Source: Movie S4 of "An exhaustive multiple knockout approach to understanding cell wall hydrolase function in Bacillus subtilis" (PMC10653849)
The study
The authors delete many of the cell wall hydrolases (enzymes that cut peptidoglycan bonds) of the rod-shaped bacterium Bacillus subtilis, singly and in combination, and test what the remaining ones do for growth and under environmental stresses.

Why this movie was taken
It examines how one mutant responds to added magnesium. Strain bSW490 lacks the endopeptidase gene cwlO and three genes for RlpA-like proteins (yabE, ydjM, yocH; together "∆RLPAs"); it still has the endopeptidase LytE. Cells are in a CellASIC BO4A plate in casein hydrolysate (CH) medium and imaged by phase contrast, single panel, no fluorescent marker; cells look dark on a grey background. At frame 18 the medium is exchanged for the same medium plus 20 mM Mg2+; a "+Mg" label at upper left marks this. Frames are 2 min apart, 56 frames. Scale bar 5 µm. The large round objects in the background are not explained in the paper.

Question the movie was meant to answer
How do cells of this mutant grow and look before and after magnesium is added, and does anything change?

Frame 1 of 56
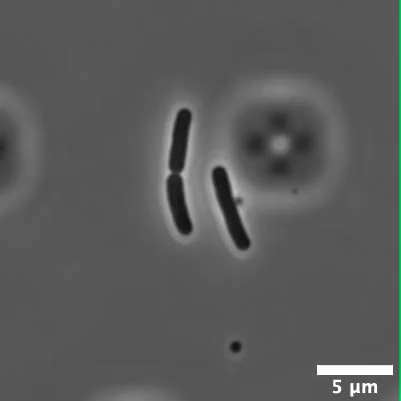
These Bacillus subtilis rods must cut their walls in order to grow. Turgor stretches a thick peptidoglycan layer while, in the wild type, the MreB-associated Rod complex inserts new strands around the cylinder. The side wall can lengthen only if endopeptidases cut the crosslinks of the older, load-bearing material. Two enzymes, CwlO and LytE, share this job, and losing both is lethal under standard conditions. This strain lacks CwlO and three RlpA-like proteins, so elongation probably rests largely on LytE. The experiment asks whether 20 mM Mg2+ changes how such cells grow and look. In other work, Mg2+ rescues shape in several B. subtilis wall mutants, perhaps by restraining hydrolases or altering wall synthesis; if it restrained LytE here, elongation could suffer.

Before Mg2+ is added, the cells are intact rods, uniformly phase-dark and so still holding dense cytoplasm, with no bulges or lysis. Two sisters of about 4 µm meet end to end at a deep constriction, so their division is well advanced, though phase contrast cannot show whether the septal wall is fully split. The neighbouring cell, about 5.5 µm long, has no visible constriction. All are roughly 0.9 µm wide and some curve gently, which might reflect uneven side-wall expansion, a trait reported for cwlO mutants. One frame cannot give a growth rate.

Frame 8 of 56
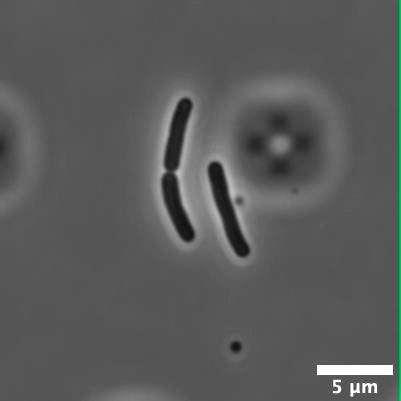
All three cells elongate through this Mg2+-free baseline, so their walls are being cut and extended without CwlO or the three RlpA-like proteins. In 14 min each sister goes from just over 4 to nearly 5 µm, and the neighbour from about 5.7 to 6.5 µm. That is roughly 15%, gained gradually, implying a doubling time of about 65–75 min. This is slow for *B. subtilis* in rich medium, but without the temperature or a wild-type control I can't blame the mutations.

Width stays near 0.9 µm and the cytoplasm stays phase-dark, so the gain is cylindrical growth, not swelling. LytE is probably making the required cuts.

The sisters still meet at their constriction, now at a sharper angle, with their free ends further apart. They may be joined by uncleaved septal wall, bending there as they push on each other. The neighbour shows no clear constriction and is more bowed, consistent with uneven side-wall expansion, though outside forces could also bend it.

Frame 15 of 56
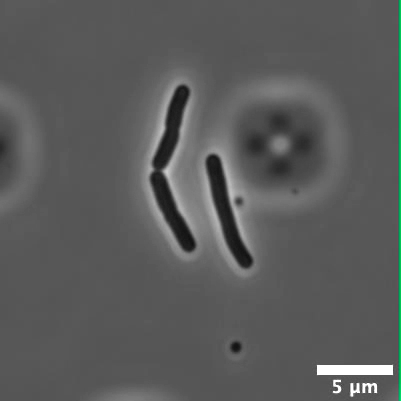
The cells keep elongating before Mg2+, and the upper sister now seems to be starting another division while still touching its sibling. In 14 min each sister goes from about 4.9 to 5.8 µm and the neighbour from about 6.6 to 7.9 µm, roughly 19%, or a doubling time near 55 min. That is somewhat faster than my earlier estimate, perhaps from recovery after loading, though measurement error could contribute. Width holds and no cell bulges or lyses, so wall cutting, probably by LytE, still keeps pace with growth.

The upper sister develops a mid-cell kink, faint at first and then sharp, with a notch on one side. A new septum that has begun to split unevenly could act as a hinge there, but local bending of the side wall is also possible. The sisters' older junction folds further, from about 150° to 135°, without parting, which supports persistent attachment. The longer neighbour still lacks a clear constriction, though it could contain an unsplit septum.

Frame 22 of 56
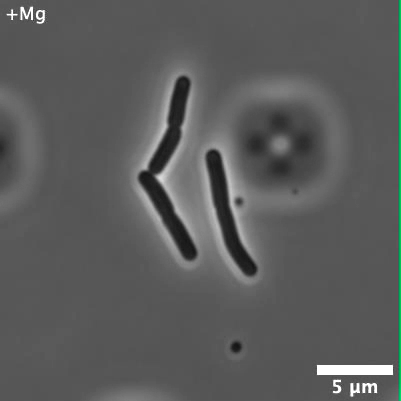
The cells keep elongating through the switch to 20 mM Mg2+, but more slowly in the first minutes after it. The neighbour's upper pole had been advancing about 0.1 µm every 2 min; it moves only 0.02–0.03 µm per step just after the switch and about 0.05 µm by 8 min. Over the whole interval each sister still grows from about 5.8 to 6.8 µm and the neighbour from about 7.9 to 8.9 µm, at steady width and without lysis, so wall cutting, probably by LytE, has not stopped. Wild-type cells in the companion movie show a similar dip at the same exchange. It is therefore probably a general response to the new medium, perhaps a small loss of turgor, and not evidence that LytE is failing.

The upper sister's kink deepens into a clear mid-cell constriction between halves of about 3.4 µm, favouring septum splitting over simple side-wall bending. It began before Mg2+, so magnesium did not trigger it. The lower sister gains a shallower mid-cell notch, probably its own division starting.

At the older junction, the two poles now sit offset, one against the other's flank. That weakens my case for firm attachment: they may be joined only at one edge, or already separated and sliding.

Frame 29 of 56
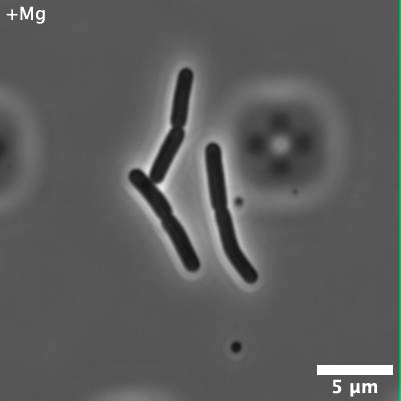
About 22 min after Mg2+ arrives, the cells still elongate and proceed through division, but they have not regained their earlier rate. The sisters gain roughly 13–17%, reaching 7.8–7.9 µm, and the neighbour under 10%. Together that is a doubling time of about 70–85 min, against about 50 min just before the switch. Width holds and the cytoplasm stays dense, so the wall is still being cut and extended. Slower growth is what a partial restraint of LytE would produce, but wild-type cells in the companion movie also grow more slowly after the exchange, so the rate alone cannot show it.

The upper sister's constriction is now a deep cleft between near-equal halves, so septal wall splitting is probably almost complete. The lower sister's notch deepens, and the neighbour gains one near mid-cell, evidence that it too is dividing. Septal splitting thus continues in Mg2+, probably by other hydrolases as well as LytE.

At the older junction, one sister's pole slides about 1 µm along the other's flank. That contradicts my earlier inference of persistent attachment: these sisters have very probably separated, and growth pushes them past each other.

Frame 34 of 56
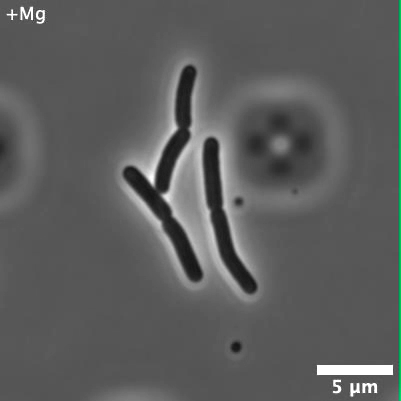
The upper sister's outer daughter stutters about 24 min into 20 mM Mg2+: its free pole, which had advanced at every step of the baseline, draws back by about 0.15 µm in 2 min while its sides narrow slightly and turn uneven. It regains the lost length within about 4 min and looks smooth again soon after. The other poles keep moving outward in that step, so this is a change in one cell. A walled rod under turgor should not shorten, so it probably lost turgor briefly, perhaps through a small leak where the stretched envelope failed, and then resealed. Too little crosslink cutting by LytE could cause this, but one episode cannot show it.

The interval as a whole is still one of growth. All three lineages gain roughly 12–15% in 10 min, the sisters reaching about 9 µm and the dividing neighbour nearly 11 µm, without lysis. Septal splitting advances in the neighbour and lower sister, whose shallow notches become deep clefts. The upper sister's two new poles round off and sit slightly offset.

Both daughters of the upper sister progressively bow. The lower one pushes its pole about 1 µm further along its sibling's flank, so compression could bend it. The upper one curves despite a free outer end, making uneven side-wall expansion plausible. Mg2+ has not visibly straightened these cells.

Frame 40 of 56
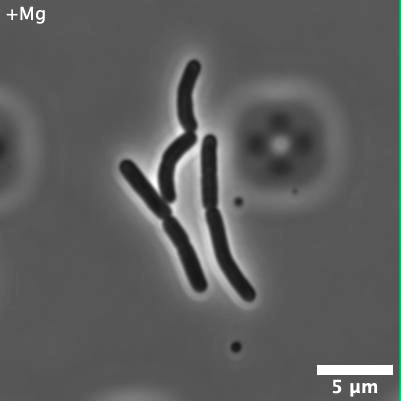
A second and larger stutter strikes about 42 min into Mg2+, and it affects more than one cell. After growing steadily, the neighbour's upper daughter shortens by roughly 0.4 µm within one 2 min step, narrows slightly and takes on an uneven outline that persists in the next frame. In the same step the upper sister's outer daughter, which stuttered before, draws its free pole back by about 0.1 µm. One step earlier, the lower sister's outer daughter pauses. A rod under turgor should not retract, so these cells have probably lost turgor, perhaps through brief membrane or wall breaches. They stay phase-dark, so they have not visibly lost their cytoplasm, and nothing lyses. The shrunken cell's sister half stays smooth, implying that the septum already separates their cytoplasms. Repeated stutters that begin only after the switch point toward Mg2+, though crowding has also increased.

The cells still gain about 11% in combined length in 12 min. The daughter wedged between its sister and sibling bends into a strong arc as its pole slides further along the sibling's flank, favouring compression. Its outer sister also bows more despite a free end, so uneven side-wall growth may contribute.

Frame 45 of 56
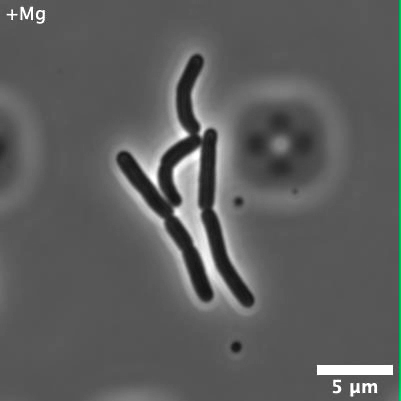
The shrunken daughter recovers, so its sudden retraction was not the start of lysis. Its outline stays uneven for several minutes, then turns smooth by about 50 min into Mg2+ as it re-lengthens from roughly 4.8 to 5.3 µm. It probably resealed a breach and rebuilt turgor, or a brief osmotic disturbance passed; phase contrast cannot tell which. Its sister then appears to stutter in turn: about 48 min into Mg2+ that cell's free pole draws back by roughly 0.1 µm, then advances again.

Between these episodes growth goes on. Combined length rises about 10% in 10 min, a doubling time near 70 min, so the wall is still being cut, probably by LytE, but more slowly and less evenly than before Mg2+.

The lower sister's inner daughter develops a notch somewhat off mid-cell, closer to its sibling pole, probably a new septum starting to split, though a local side-wall bend remains possible. The arched daughter folds toward an elbow as its upper pole meets the neighbour while its lower pole presses on its sibling's flank, which strengthens the case for compression. Its outer sister also bends more angularly near mid-cell despite a free end; a new septum acting as a hinge could contribute, but no cleft confirms one.

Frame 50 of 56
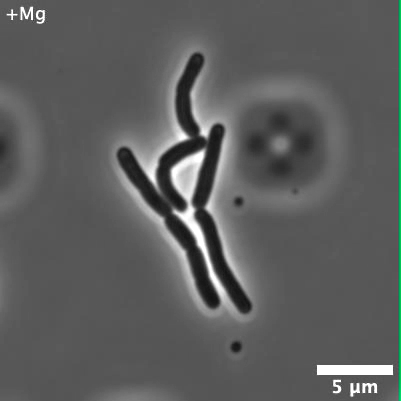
The stuttering spreads about an hour into 20 mM Mg2+. In three successive 2 min steps, three daughters each draw back a free pole by about 0.1 µm: the lower sister's outer daughter, which also narrows and shows faint pale specks inside, then the neighbour's lower daughter, then the upper sister's outer daughter. Each stays phase-dark and none lyses. Only one daughter with a free pole, the lower sister's inner one, advances steadily throughout. This pattern of growth, sudden shrinkage and resumption suggests that walls are not being loosened fast enough, so the envelope is strained, leaks and reseals. Restraint of LytE by Mg2+ would explain it, since this strain has no CwlO to take over; in other work, excess Mg2+ protects B. subtilis from lysis by added LytE [PMC8782873]. Net growth slows to about 8–9% in 10 min, a doubling time near 90 min.

A further round of septum splitting begins. The lower sister's inner daughter deepens its off-centre notch, and its longer half develops a faint kink, perhaps a second septum or uneven side-wall expansion.

The arched daughter lengthens between contacts at both ends. Its upper pole pushes the neighbour's upper daughter aside, pivoting it at its junction. The arch tightens, and a small nick at its elbow could mark a new septum or merely compression.

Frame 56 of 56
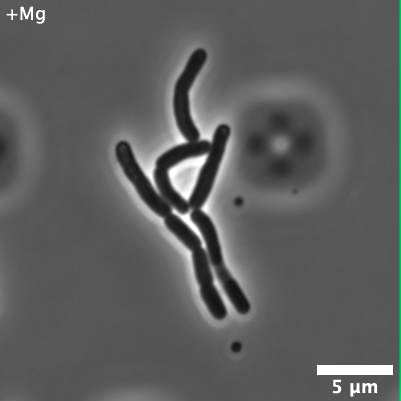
The envelope damage becomes visible inside the cells more than an hour into Mg2+, and growth keeps slowing. At about 66 min the neighbour's lower daughter, which has already retracted twice, draws its pole back again by about 0.13 µm and pales and narrows near mid-cell. By 72 min the pale stretch lies between two dark, sharply ended halves, and it stays to the end. Either the cytoplasm has pulled back from the wall there, or a small compartment between two septa has leaked its contents while the flanking ones survive. From about 68 min the lower sister's outer daughter shows pale pockets. They persist for some 6 min while the cell still lengthens, then fade in the last frame as its pole turns paler, probably a disturbed membrane or local plasmolysis. Together with the repeated shrinkages, this suggests walls that cannot expand fast enough, as expected if Mg2+ restrains LytE; chamber stress could add to it.

Growth is now uneven. Both neighbour daughters almost stop, while the other two lineages still gain roughly 10% in 12 min, so wall cutting has not ceased. The lower sister's inner daughter now has two clefts, so its earlier kink was probably a second septum. The arch's sharper nick favours a septal hinge under compression. Mg2+ neither stops all elongation nor visibly straightens these cells.

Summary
*B. subtilis* elongates by inserting new peptidoglycan while endopeptidases cut old crosslinks. Without CwlO and the three RlpA-like proteins, LytE probably does most of this cutting.

Before Mg2+ (0–34 min), three rods lengthened smoothly from about 14 to 19.5 µm combined by 28 min, doubling in about 55 min. Every trackable free pole advanced at every step. Width held near 0.9 µm, and one cell began a mid-cell constriction.

Mg2+ arrived at 34 min. Growth slowed at once, but septum splitting continued, and by 66 min all three rods had deep clefts at mid-cell. From 58 min, growth became stuttery. One daughter drew back its pole by 0.15 µm and recovered. At 76 min another shrank by about 0.4 µm as a second retracted slightly, and further retractions of about 0.1 µm followed in four daughters up to 100 min. From 100 min, one cell developed a lasting pale, narrow mid-cell stretch and another developed pale pockets for some 6 min. No whole cell lysed.

Total length reached roughly 40 µm at 110 min. The doubling time was about 70–85 min for most of the time in Mg2+ and over 100 min in the last 20 min.

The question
Before Mg2+ these mutants grow steadily as slightly curved rods of constant width (frames 1–17). After it, something does change: elongation becomes intermittent, with sudden shrinkage and recovery from about 24 min (frame 30), more often by about an hour (frames 48–51), and local damage at the end. Septum splitting goes on, and the cells do not straighten.

The companion wild-type movie, with the same Mg2+ switch, helps separate causes. Wild-type growth also dips at the exchange and is slower afterwards, and those cells also crowd and bend, so slower growth and bending are not specific to this mutant. The wild-type poles I could track show no such retractions, and no wild-type cell shows pale zones. The study's authors describe similar "stuttery" growth before lysis when LytE is withdrawn from cells lacking CwlO. The simplest reading is that Mg2+ restrains LytE, or its access to the wall, and this strain has no CwlO to compensate. In other work, excess Mg2+ protects cells from added LytE [PMC8782873]. Here that remains an inference: only three starting cells were followed, no Mg2+-free run of this mutant is available, LytE was not measured, and the movie cannot separate loss of CwlO from loss of the RlpA-like proteins.

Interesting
1. Retractions recur in several daughters, only after Mg2+, and most recover within minutes (frames 30, 39, 42, 48–51). They are probably brief losses of turgor through breaches that reseal. The shrinkage is clear, the cause uncertain. Imaging every few seconds with a membrane-potential dye and propidium iodide would test this; restoring *cwlO*, or inducing more LytE, should abolish it if LytE is limiting.

2. Pale zones appeared late, at mid-cell in one cell and toward a free pole in another (frames 51–56). The mid-cell zone, with sharp ends, could be a leaked compartment between two septa or local plasmolysis. I am moderately confident that the envelope is disturbed. Membrane dye, cytoplasmic GFP and a parallel Mg2+-free run would separate these.

3. Bends sharpened in the arched daughter, squeezed at both ends, and in its outer sister, whose outer end is free (frames 34–56). Compression probably bends the first. Uneven side-wall growth or a septal hinge could contribute in the second. My confidence is low to moderate. Growing isolated cells with fluorescent D-amino acids and labelled FtsZ would distinguish these.

